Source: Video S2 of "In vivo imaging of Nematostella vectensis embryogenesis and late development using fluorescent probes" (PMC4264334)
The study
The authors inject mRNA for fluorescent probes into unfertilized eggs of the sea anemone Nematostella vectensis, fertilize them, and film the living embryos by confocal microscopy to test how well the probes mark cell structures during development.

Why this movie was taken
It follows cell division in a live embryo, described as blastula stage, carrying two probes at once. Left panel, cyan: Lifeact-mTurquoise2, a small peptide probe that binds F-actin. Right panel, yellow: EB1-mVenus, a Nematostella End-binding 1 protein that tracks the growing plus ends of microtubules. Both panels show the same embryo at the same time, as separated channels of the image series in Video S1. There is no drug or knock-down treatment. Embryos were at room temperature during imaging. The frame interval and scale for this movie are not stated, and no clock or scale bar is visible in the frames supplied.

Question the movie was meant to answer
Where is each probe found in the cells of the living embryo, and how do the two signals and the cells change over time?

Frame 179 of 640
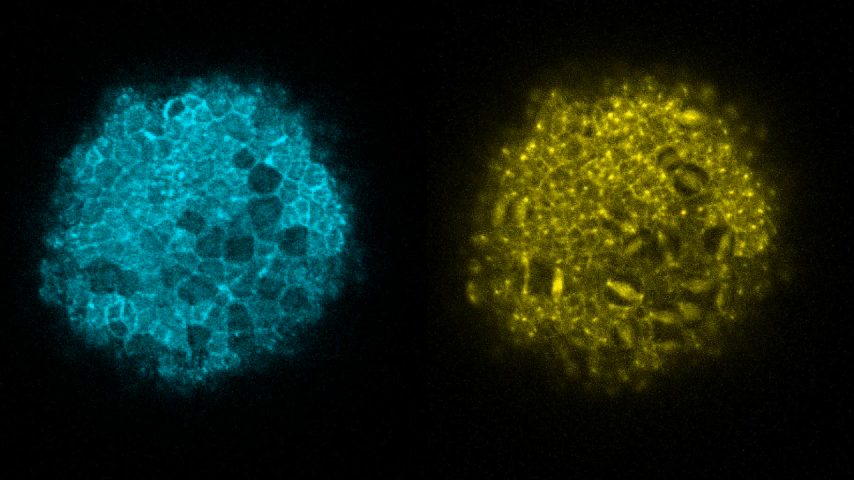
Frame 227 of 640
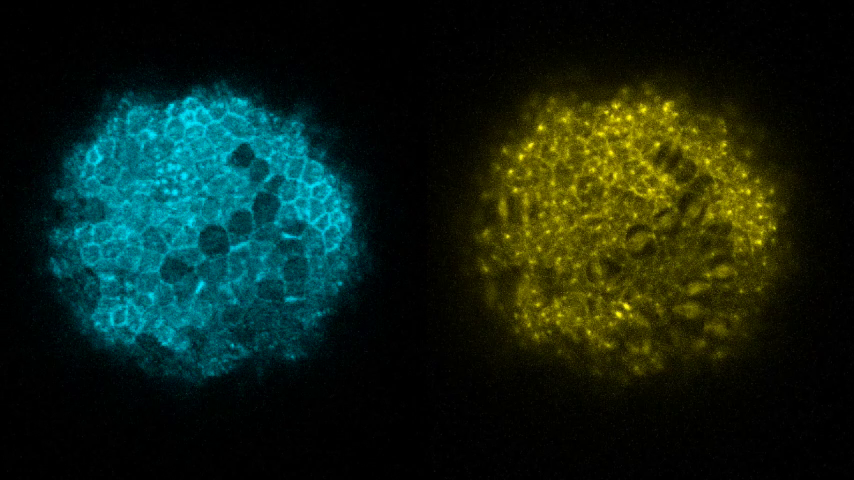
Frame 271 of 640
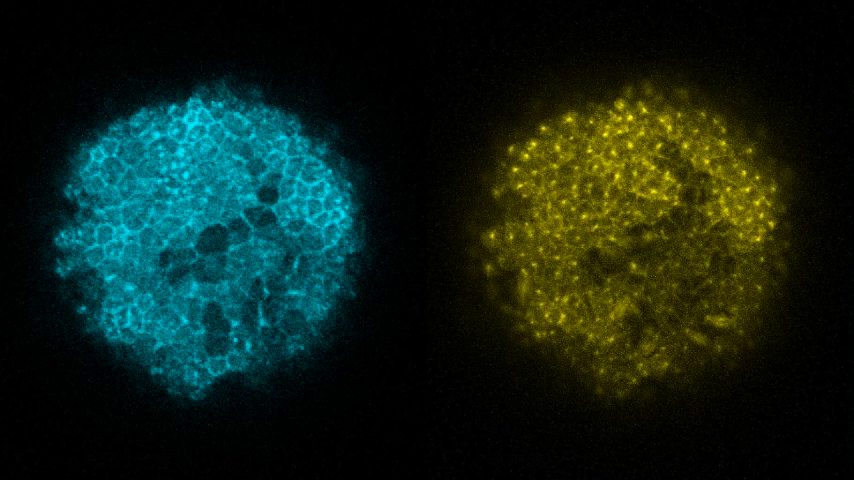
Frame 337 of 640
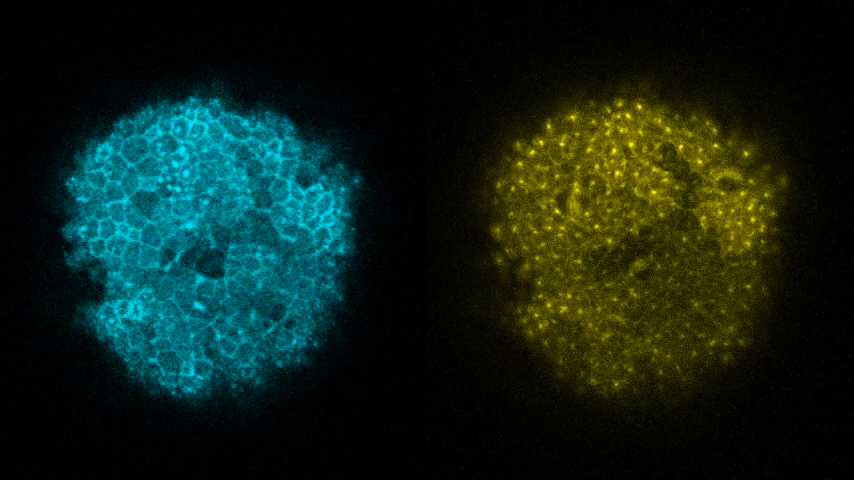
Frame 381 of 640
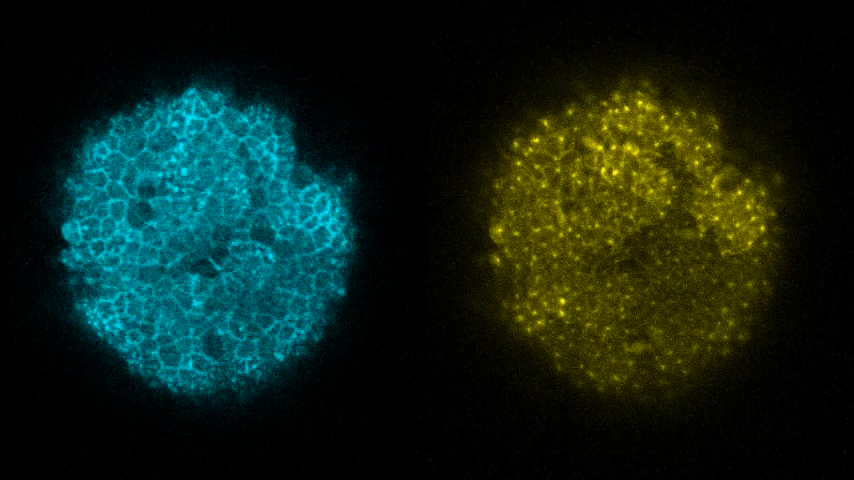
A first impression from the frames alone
A cluster of round Lifeact puncta persists for hundreds of frames where the wall later dips. Seen: from about frame 153 a dozen or so round, Lifeact-bright spots, smaller than cells, gather in one patch. They stay clustered through 227-388 while cells around them divide, and they line the lower edge of the heart-shaped notch at 451-466. Some sit in the middle of a cell with its own actin rim (247, 310-372), and one lies inside a darkened cell at 411. They do not look like contact bars, which are straight and transient. Established: apical actin can concentrate around basal bodies, in microvillar caps or in constricting apices. Inference: this could be a local apical specialisation (early ciliation or apical constriction) marking a site that bends later. Cell fragments, granules or a grazing section through apical caps could give the same look. The notes do not explain this structure.

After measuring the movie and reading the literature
Bright spots in the embryo wall: perhaps nuclei
One sea anemone embryo has a real, long-lived patch of round spots bright for the actin probe; most of those measured are dim for the microtubule probe and one fades as its cell divides, so they may be ordinary cell nuclei, and they do not reliably mark where the wall later dips.

What could not be tested comes first. There is no nuclear marker, no z-stack and no second blastula, so the identity of the spots cannot be proved here. Two tests also went against the reading I favour: the followed spot shows no nuclear 'flash', and isolated spots precede only 6 of 43 cell-darkening events, no more than chance (14% against 14%).

The spots themselves are real. In one embryo a strict test finds none in the upper-centre patch at frame 101, 4 at 153 and 10-13 from 269 to 387, at 2.0-4.7 times the density outside between 227 and 475. A looser test shows only a mild excess. Six of 11 followed spots end between 375 and 563; the other five tracks are not reliable to the end.

Most patch spots are dim for EB1: 4 of 5 at frame 227 and 7 of 11 at 311, while 2 of 11 at 311 are EB1-bright. Averaged profiles agree, but come from hand-picked EB1-low spots.

One spot, at (185,172), gives a full sequence. It is an EB1-dark hole, by 379-383 lying between two EB1 dots; EB1 then fills the hole, a spindle forms, the cell darkens and the Lifeact spot fades from 222 to 111 by 423. A nucleus entering mitosis would do this. A second spot is lost with a dividing cell, by eye only. The paper shows Lifeact in nuclei overlapping a nuclear marker, with EB1 centrosomes beside them, and MOESM5 shows similar round bodies at an earlier stage.

I give nuclei about 65% for that one spot and 45% for the others. Against it, the Lifeact spot stays round after EB1 enters, the spots are small, and the peak may be display-limited. Microvillar tufts or fragments (about 30%) and an apical actin cap (about 20%) remain open for the others. Why they cluster is untested; a local difference in focal depth is a guess.

The proposed link to bending is not supported. Of 8 tested dips among 19 detected, spots were dense before two, which adjoin each other; they were ordinary or sparse before six, including the second and third deepest. Dividing cells were frequent at only two of eight, so they do not explain dips in general either.

The other movies with this patch are the same embryo. What is left over from the paper is an unidentified patch of small spots in one blastula, of modest interest. A z-stack with a nuclear marker would settle it.

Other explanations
Apical actin cap or early ciliary specialisation (about 20%): could also be lost at mitosis and lie beside a centrosome. Against: most patch puncta are EB1-low (7 of 11 at 311), and 1 sits between two EB1 dots. Not excluded, since depth is unknown.
Microvillar tufts in a grazing section, or cell fragments (about 30% for the small, close-set puncta): Lifeact-rich, EB1-poor, spaced below cell size. Against: loss with mitosis, seen in only 2 puncta.
Apical constriction marking a bend (under 5%): no shrinking rim was seen by eye; rim area was not measured.
EB1 bleed-through or noise (under 2%): local Lifeact-EB1 correlation is -0.12 in the patch, +0.06 to +0.18 elsewhere.
Marking dips: 8 of 19 detected dips were tested. Puncta were dense before 2 of 8, the top notch (8.2 v mean 4.4, rank 0.92) and the adjoining 132-degree dip (5.8 v 3.8, rank 0.92), which are not independent; ordinary or sparse before 6 of 8 (ranks 0.21-0.71), including the second and third deepest. Dark mitotic cells were frequent at 2 of 8 dips, so mitosis is not a general cause either.

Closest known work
PMC4264334 (source, opened): same probes; round Lifeact-bright nuclei with EB1 centrosomes in early cleavage. Left over: an unidentified patch of smaller spots in one blastula. PMC4476184 (opened, passages): Nematostella polarity proteins, apical from blastula, around nuclei before mitosis; no Lifeact puncta patch in passages read. PMC5576072 (search abstract only, not opened): Lifeact in Hydra bud bending; different animal and stage.

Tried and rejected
EB1 bleed-through as the source. Loose blob detection and automatic tracks, which pick up cell corners. A punctum before every mitosis: 6 of 43 onsets, equal to control; the same detector does find the visible case at (189,177), 1.56-1.58. Puncta as a predictor of dips: 2 of 8. Phase-contrast inset: no matching bodies made out by eye. A check returned no output and was rerun as a check.

